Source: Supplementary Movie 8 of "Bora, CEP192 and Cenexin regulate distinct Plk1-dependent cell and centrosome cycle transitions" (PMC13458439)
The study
The authors use siRNA to deplete proteins that activate Plk1 (Bora, Cep192, Cenexin) in hTERT-RPE1 cells, a non-transformed human line, and ask which steps of the cell cycle and centrosome cycle each one affects.

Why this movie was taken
It is the control (non-targeting siRNA, siControl) for the G2 series. The cells carry endogenously tagged mRuby-PCNA, a replication protein whose nuclear pattern is used to stage cells: punctate in S phase, more uniform and bright in G2. SiR-tubulin labels microtubules and SPY505-DNA labels DNA. The colour key is not given; red is probably PCNA, green microtubules and blue DNA. Single panel, one cell followed, with parts of neighbours at the edges. One image every 10 min; the printed clock (read as h:min) runs from 00:00 to 04:30. Played at 5 frames per second. Scale bar 5 µm.

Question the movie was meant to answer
How do the PCNA, DNA and microtubule signals change over time in a control cell, and how long does its G2 phase last?

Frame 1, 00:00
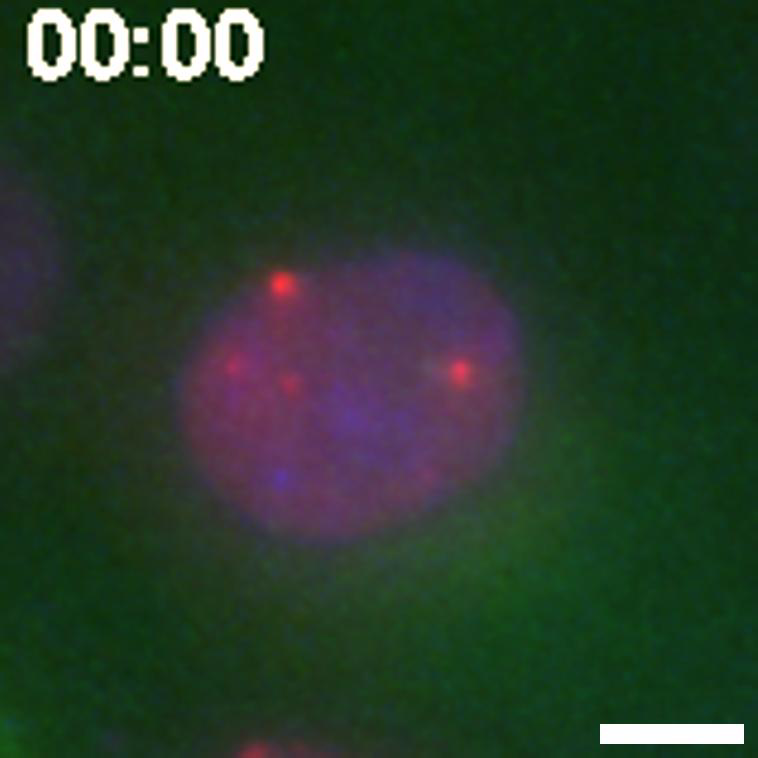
This RPE1 cell is probably finishing DNA replication. PCNA is the sliding clamp that holds DNA polymerases on the template, so it clusters where many replication forks are active and disperses through the nucleoplasm when they finish. Here the presumed PCNA signal is concentrated in two strong foci, one at the nuclear edge, plus a few weaker ones, above a diffuse nuclear pool. In other mammalian cells, such sparse, large foci mark late S phase, when heterochromatin is copied; a single frame cannot exclude persistent repair foci.

DNA fills a smooth, oval nucleus about 12 by 10 µm, with no sign of condensation. Microtubules form a hazy cytoplasmic network, somewhat denser beside one flank of the nucleus. A faint tubulin point also overlies the nucleus, away from the dense chromatin spots; it could be the centrosome lying above or below the nucleus, but it has no visible aster. The cell is therefore still in interphase.

Loss of the last foci will mark G2 entry. In G2, cells normally build up cyclin B–Cdk1 and Plk1 activity; Bora helps Aurora A activate Plk1, while Cep192 acts as a centrosomal scaffold for these kinases. Plk1 then promotes mitotic entry and centrosome maturation. With these activators intact, this control sets the normal interval from the end of replication to mitosis, against which depleted cells can be compared.

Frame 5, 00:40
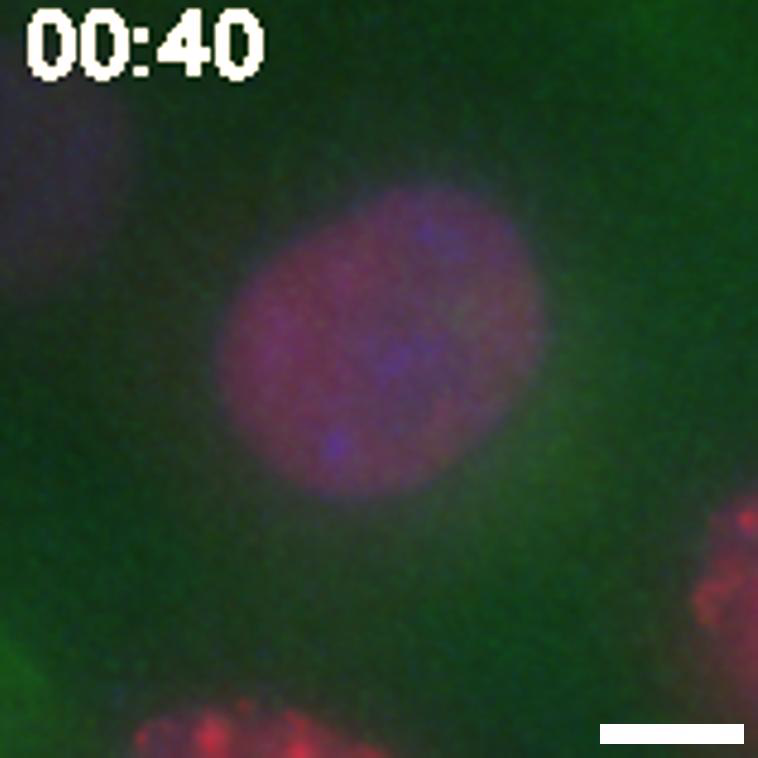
The cell has finished bulk DNA replication and crossed into G2. Its weaker PCNA foci are gone by 00:10 and the two strong ones have dimmed; only a trace remains at the nuclear edge at 00:20, and from 00:30 PCNA is diffuse. This stepwise loss fits the last replication domains finishing at slightly different times, and weakens the case for persistent repair foci. A neighbour keeps bright foci throughout, so bleaching is an unlikely explanation, though some focal drift is possible. As forks converge, the ATAD5–RFC-like complex is known to unload PCNA, which here probably rejoins the nucleoplasmic pool.

G2 can therefore be timed from about 00:20–00:30. In other human cells, the end of replication relieves ATR/Chk1 restraint, letting Cdk1 and Plk1 activity begin to rise; neither is reported here. Chromatin remains uncondensed, with the same few dense spots, and microtubules still form a hazy interphase network, so mitotic preparation is not yet visible.

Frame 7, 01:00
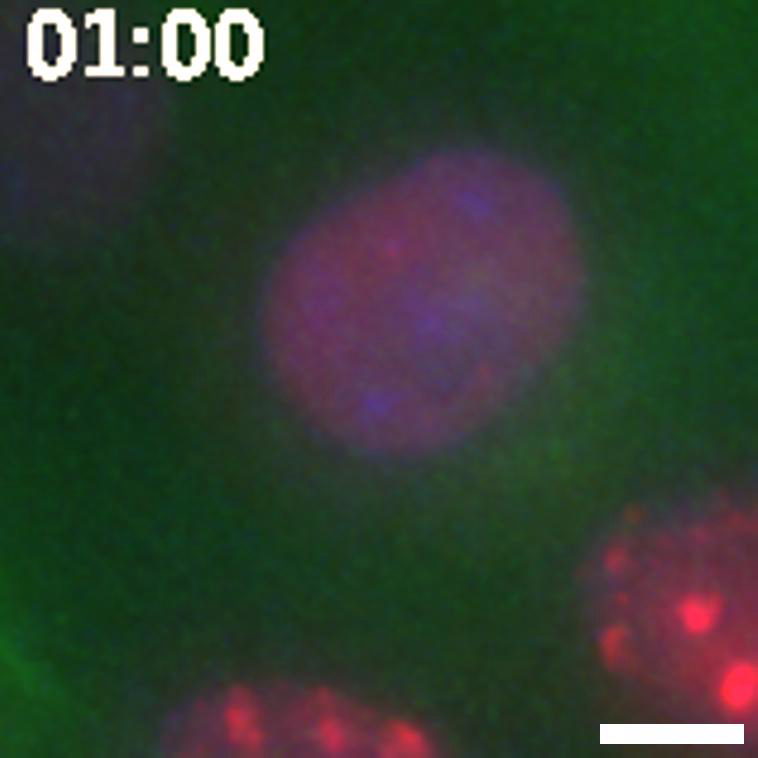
The cell remains in early G2, about 30–40 minutes after its bulk replication ended, and shows no visible mitotic preparation. PCNA stays mostly diffuse, and the strong late-S foci have not returned. Two faint PCNA puncta, one inside the nucleus and one near its edge, are present at 00:50 and 01:00. They stand clearly above the nuclear background at 01:00 and sit where weak puncta already lay at 00:00–00:20, so they are probably real, persistent sites. At roughly a sixth of the brightness of the strong foci at 00:00, they could be small amounts of PCNA at the last replicating DNA or at repair sites. A slight focus change could explain why they were hard to see at 00:30–00:40. The end of bulk replication still falls at 00:20–00:30, but a little synthesis may continue beyond it.

The neighbour entering view makes a useful comparison: it holds PCNA in very bright large foci plus smaller peripheral ones, consistent with mid-to-late S phase. The reporter can therefore still reveal active replication.

Chromatin keeps its few dense spots without condensing, and the microtubules remain a hazy network. Cdk1 and Plk1 activity may be rising, but nothing here reports it.

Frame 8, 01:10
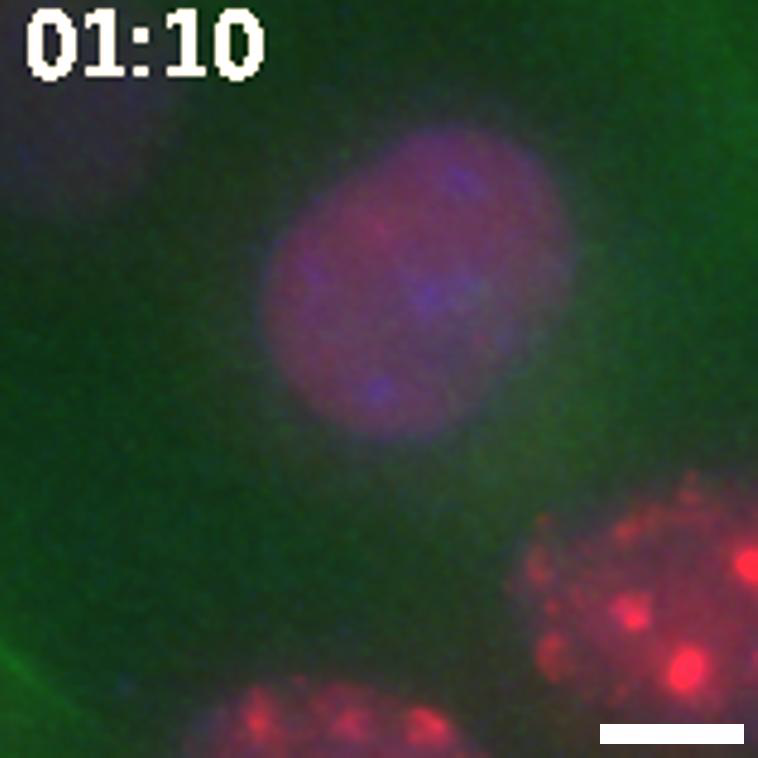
The tracked cell stays in early G2, now roughly 40–50 minutes after bulk replication ended, with no visible step toward mitosis. Its two faint PCNA puncta persist, the internal one about as bright as before and the one near the nuclear edge slightly dimmer. Neither has grown into a large replication focus, and both keep their places in the nucleus. They may be last small stretches of DNA still being copied, or repair sites; the marker cannot tell these apart. The end of bulk replication at about 00:20–00:30 stands. Chromatin keeps the same few dense spots, and the microtubules show no aster or bundling beyond the slight haze beside the nucleus.

The neighbour moving further into view holds PCNA in at least three large foci and a rim of small ones along the nuclear edge. The foci that can be followed keep their arrangement over 10 minutes, as expected if clusters of forks work through fixed heterochromatin domains, which in other mammalian cells takes tens of minutes or longer. The tracked cell's mostly quiet nucleus therefore probably reflects completed bulk replication, while any build-up of cyclin B–Cdk1 and Plk1 activity remains invisible to these markers.

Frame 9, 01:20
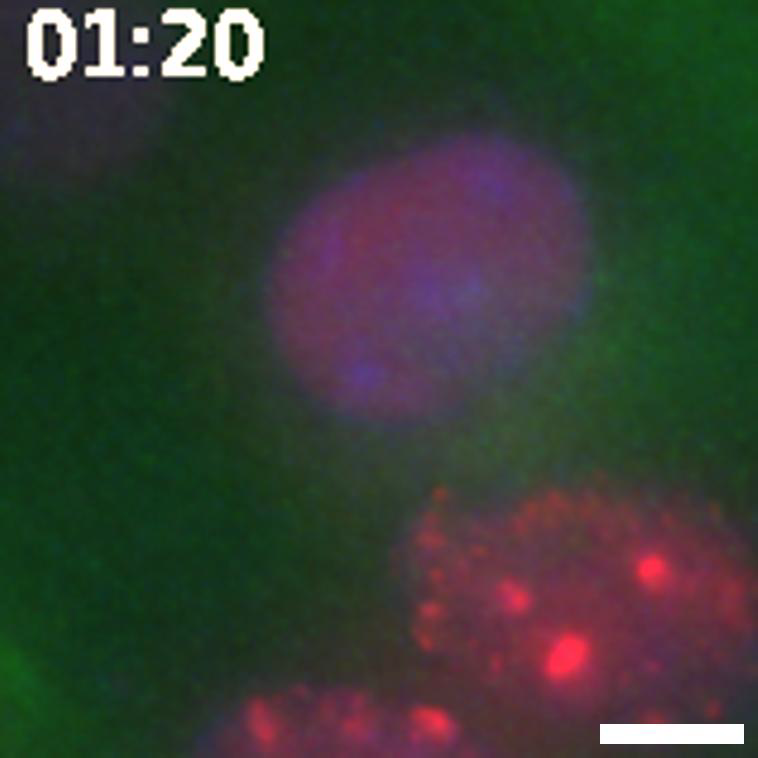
The tracked cell remains in early G2, about 50–60 minutes after bulk replication ended. Both faint PCNA puncta have now sunk into the diffuse pool, so they were not growing replication sites. If they marked a last trace of DNA synthesis, it ended by about now. Chromatin shows no condensation.

Its nucleus has turned by roughly 10–15°: the dense chromatin spots shift in opposite directions on opposite sides while broadly keeping their arrangement. In other interphase cells, dynein and the LINC complex, which links the nuclear envelope to the cytoskeleton, can turn the nucleus. Something similar may be happening here, though the hazy microtubules reveal no mechanism, and no aster is visible.

The S-phase neighbour's nucleus has moved about 4 µm, while the lower neighbour barely moved, so this is probably cell migration or nuclear repositioning rather than stage drift. Its three large PCNA foci travel together and its peripheral foci persist, consistent with replication continuing in domains anchored within the moving nucleus.

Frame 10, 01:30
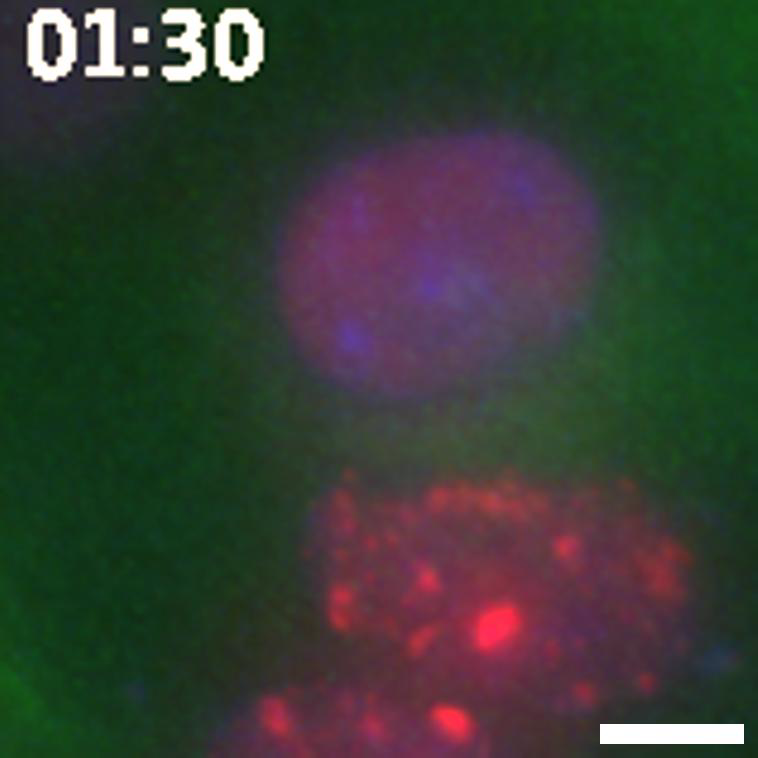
The tracked cell stays in early G2, about 60–70 minutes after bulk replication ended. Its PCNA is still diffuse, its chromatin uncondensed and its microtubules without an aster. The nucleus is still turning: dense chromatin spots near opposite edges swing around its centre together by about 15°, keeping their arrangement. This looks like rotation of a whole, still-intact interphase nucleus rather than chromatin reorganizing for mitosis. Motor forces on the envelope remain a guess.

The S-phase neighbour's nucleus moves another 3 µm or so, while the lower neighbour shifts well under 1 µm the other way, supporting migration or nuclear repositioning over stage drift. One of its three large PCNA foci has dimmed sharply while the largest stays bright and the peripheral foci stand out more. That domain may be finishing, its clamps unloading as its forks converge. However, the foci's spacing also changes slightly, so a tilt of the moving nucleus could carry this focus out of focus and bring the rim in.

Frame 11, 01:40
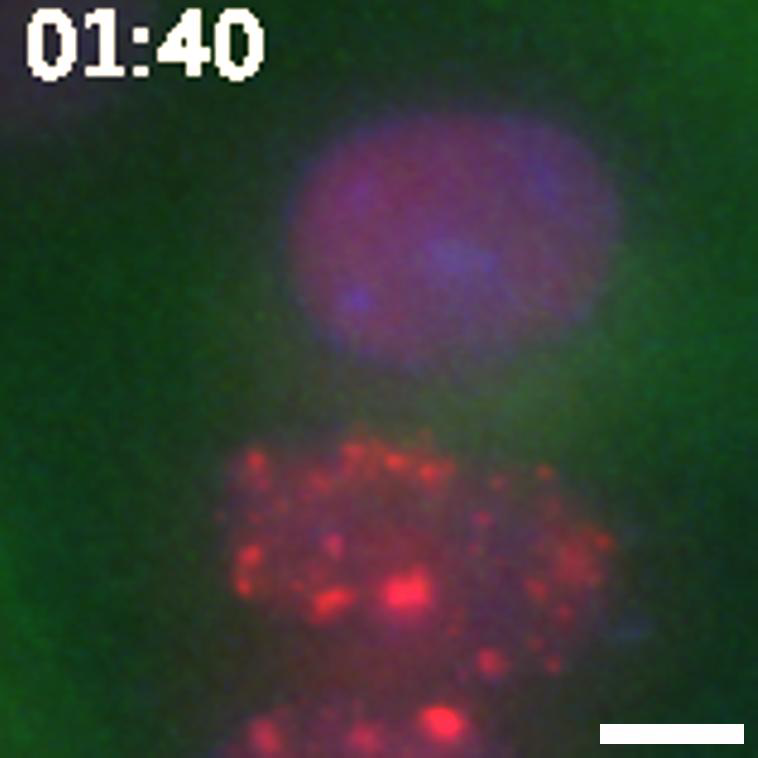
The tracked cell remains in early G2, about 70–80 minutes after bulk replication ended. PCNA is still diffuse, and the chromatin spots look softer than before, the opposite of what condensation would produce. Microtubules form no distinct aster. The line joining two dense spots on opposite sides of the nucleus swings by only about 10°, while the nucleus shifts roughly 1 µm. The interphase nucleus is still turning, perhaps a little more slowly.

The S-phase neighbour's nucleus moves another 3–3.5 µm, while the lower neighbour barely shifts. Its PCNA foci travel almost as one unit, so replication domains stay anchored in the moving chromatin. The largest focus stays bright, two smaller internal ones dim, and two near the lower edge brighten. Neighbouring domains may be finishing and starting at different times, as is known in other mammalian cells. The sharper rim foci suggest some change of focus too, so turnover at individual sites is not certain.

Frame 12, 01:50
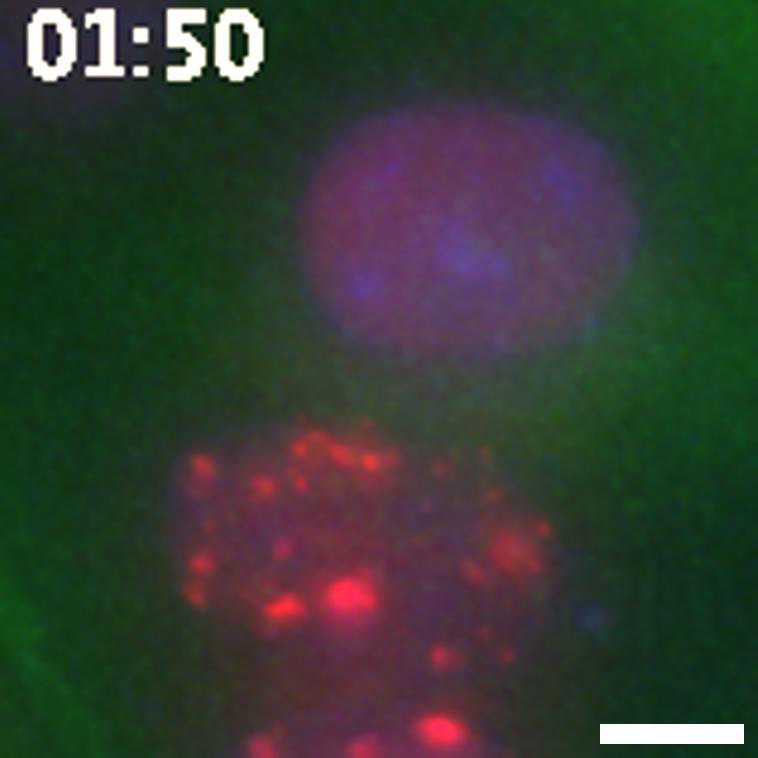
The tracked cell remains in early-to-mid G2, about 80–90 minutes after bulk replication ended, with no visible mitotic preparation. PCNA stays diffuse and the microtubule haze beside the nucleus forms no aster. One dense chromatin spot looks clearer while the opposite one fades slightly, which suggests a small focus or tilt difference rather than condensation. Nuclear turning continues to slow: the line joining these spots swings only about 5–6°, with a shift of roughly 0.6 µm. The forces on the envelope may be balancing out, though this is a guess.

The S-phase neighbour's nucleus also slows, moving about 2 µm and turning a few degrees, while the lower neighbour barely shifts. Almost all of its PCNA foci can be matched across the 10 minutes: the largest stays bright, one small internal focus dims and another near the edge sharpens. Most replication domains are therefore probably still active, with little clear turnover over this interval.

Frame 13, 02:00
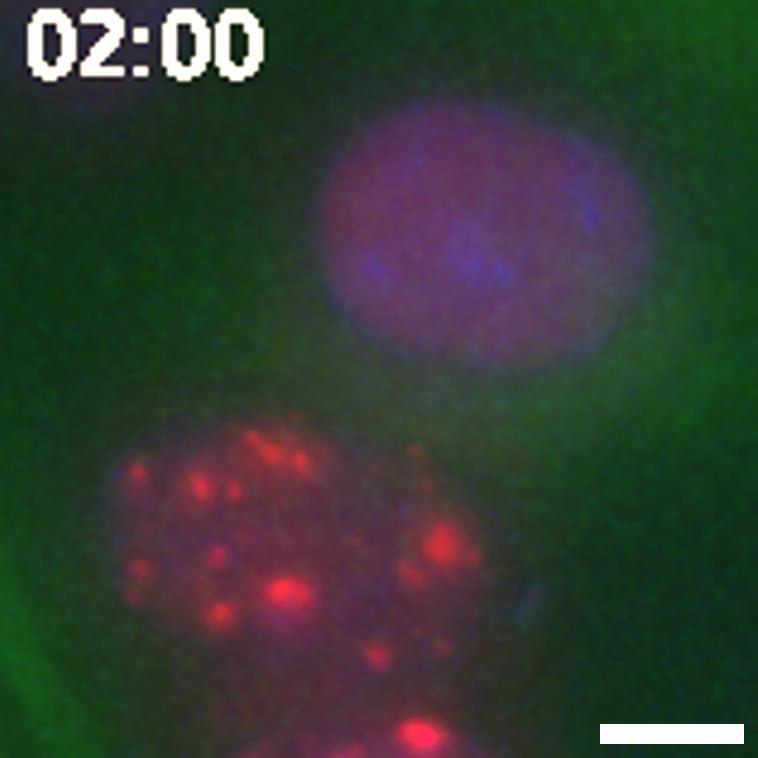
The tracked cell remains in G2, about 90–100 minutes after bulk replication ended, with diffuse PCNA, uncondensed chromatin and no microtubule aster. Its nucleus swings by about 11° and shifts roughly 0.6 µm, carrying its dense chromatin spots in largely the same arrangement. The slowing noted at 01:50 was therefore not a lasting trend; turning is uneven, as might be expected if opposing cytoskeletal forces on the envelope fluctuate.

The S-phase neighbour's nucleus moves another 2–2.5 µm, while the tracked nucleus shifts the other way, so stage drift cannot explain both. Its PCNA foci keep their arrangement, again showing replication domains anchored in moving chromatin. A large focus near one edge brightens and sharpens, while a focus beside the largest one dims and part of the opposite rim cluster fades. Some domains may be finishing as others become more active, but a slight nuclear tilt or focus change could do the same. The largest focus persists, so this cell is still replicating.

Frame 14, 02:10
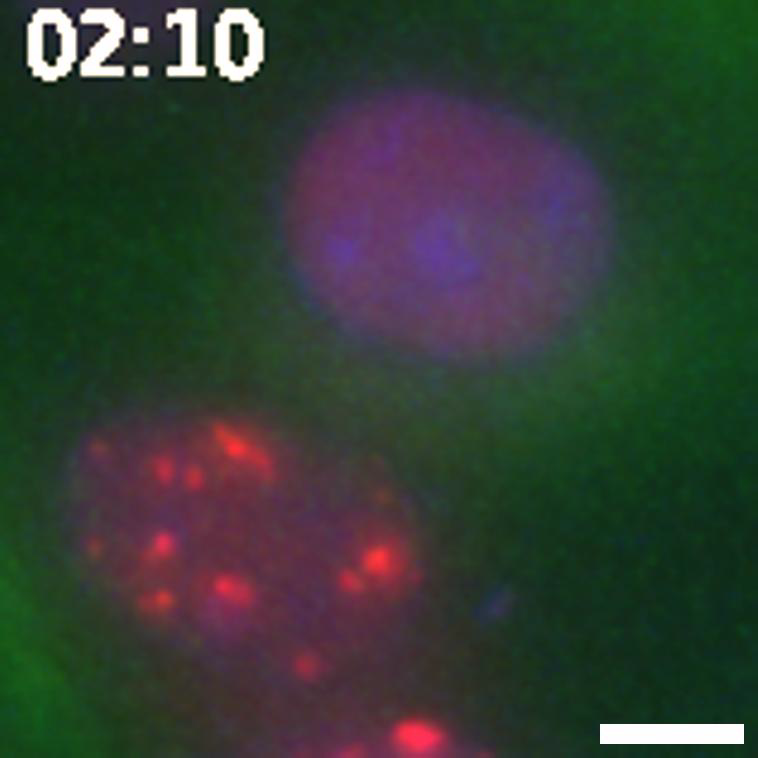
The tracked cell remains in G2, about 100–110 minutes after bulk replication ended, still with diffuse PCNA, uncondensed chromatin and no resolved microtubule aster. Its nucleus shifts about 1.2 µm but turns only about 4°, so movement is now mostly translation. The S-phase neighbour's nucleus moves about 2 µm the same way while turning roughly 9°, whereas the lower neighbour barely shifts. Uniform stage drift therefore cannot explain this; migration or nuclear repositioning remains likely.

The S-phase neighbour is still replicating, but its pattern is changing. The bright focus in the interior, among the most stable so far, dims clearly, and several small foci along one edge fade. A smaller internal focus and the large one near the opposite edge brighten. Clamps may be leaving domains that are finishing while others stay active. However, the distances between some foci shorten slightly, so tilt or focus could contribute, and the dimmed focus must stay weak to count as completion.

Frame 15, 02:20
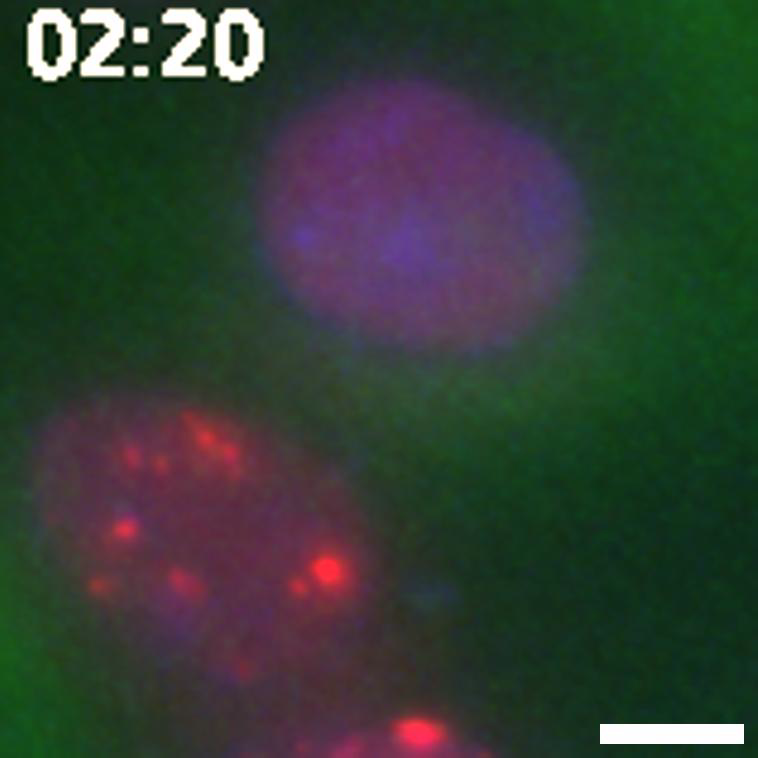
The S-phase neighbour is probably moving toward the end of replication, with PCNA leaving many sites and concentrating in one dominant domain. An interior focus, probably the one that began dimming at 02:10, weakens further, which supports completion. The elongated edge cluster and the small foci beside it fade, and several faint rim foci disappear, while the largest focus brightens. Its pattern begins to resemble the tracked cell's at 00:00. Bleaching or a general loss of focus should not brighten one site while dimming others, but the nucleus also turns about 7–8° and moves 1.5–2 µm, so tilt may still exaggerate the turnover.

The tracked cell remains in G2, about 110–120 minutes after bulk replication ended. PCNA stays diffuse and no microtubule aster is resolved. Its nucleus shifts about 1 µm and turns roughly 6°. Its dense chromatin spots soften, probably from a slight focus change, which gives no sign of condensation.

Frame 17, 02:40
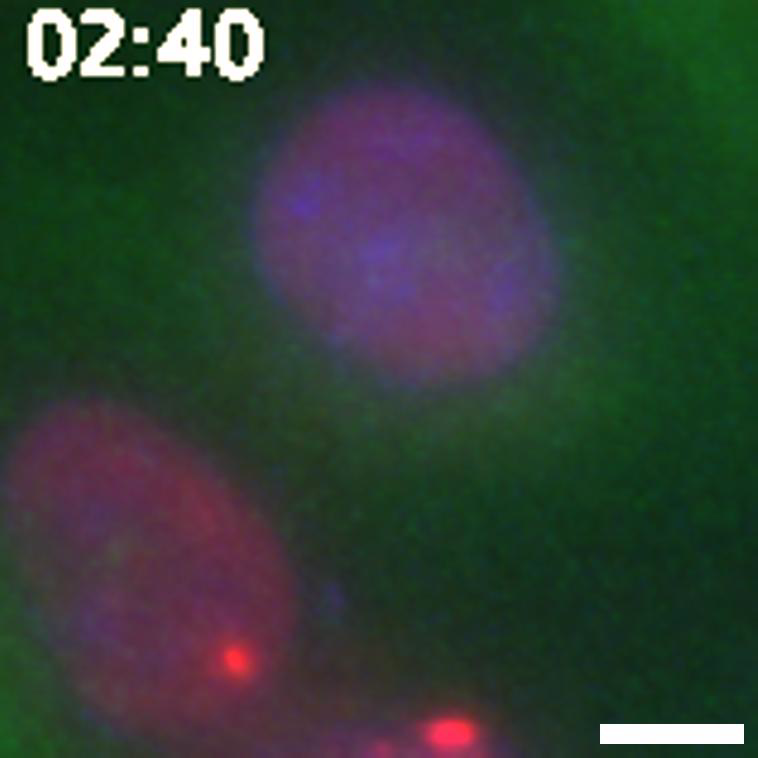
The neighbour is reaching the very end of S phase. By 02:30 nearly all its smaller PCNA foci have faded to traces, while the dominant one stays bright. By 02:40 it is the only distinct focus, somewhat smaller, within a diffuse nuclear pool that looks more prominent only because the foci have gone; its brightness has not measurably risen. This supports the completion reading at 02:20. Turning by roughly 25° could move some foci out of focus, but tilt alone would hardly remove sites across the whole nucleus while one stayed sharp. Clamps released as the last forks converge presumably join the diffuse pool, but too few were bound to brighten it visibly. The surviving focus is probably a late heterochromatin domain, so this cell is not yet in G2.

The tracked cell remains in G2, about 130–140 minutes after bulk replication ended, with diffuse PCNA, uncondensed chromatin and no resolved aster. Its nucleus turns by roughly 25–30°, mostly before 02:30, carrying the dense chromatin spots with it. Cytoskeletal forces on the envelope may act in bursts, but this turning alone does not show mitotic preparation.

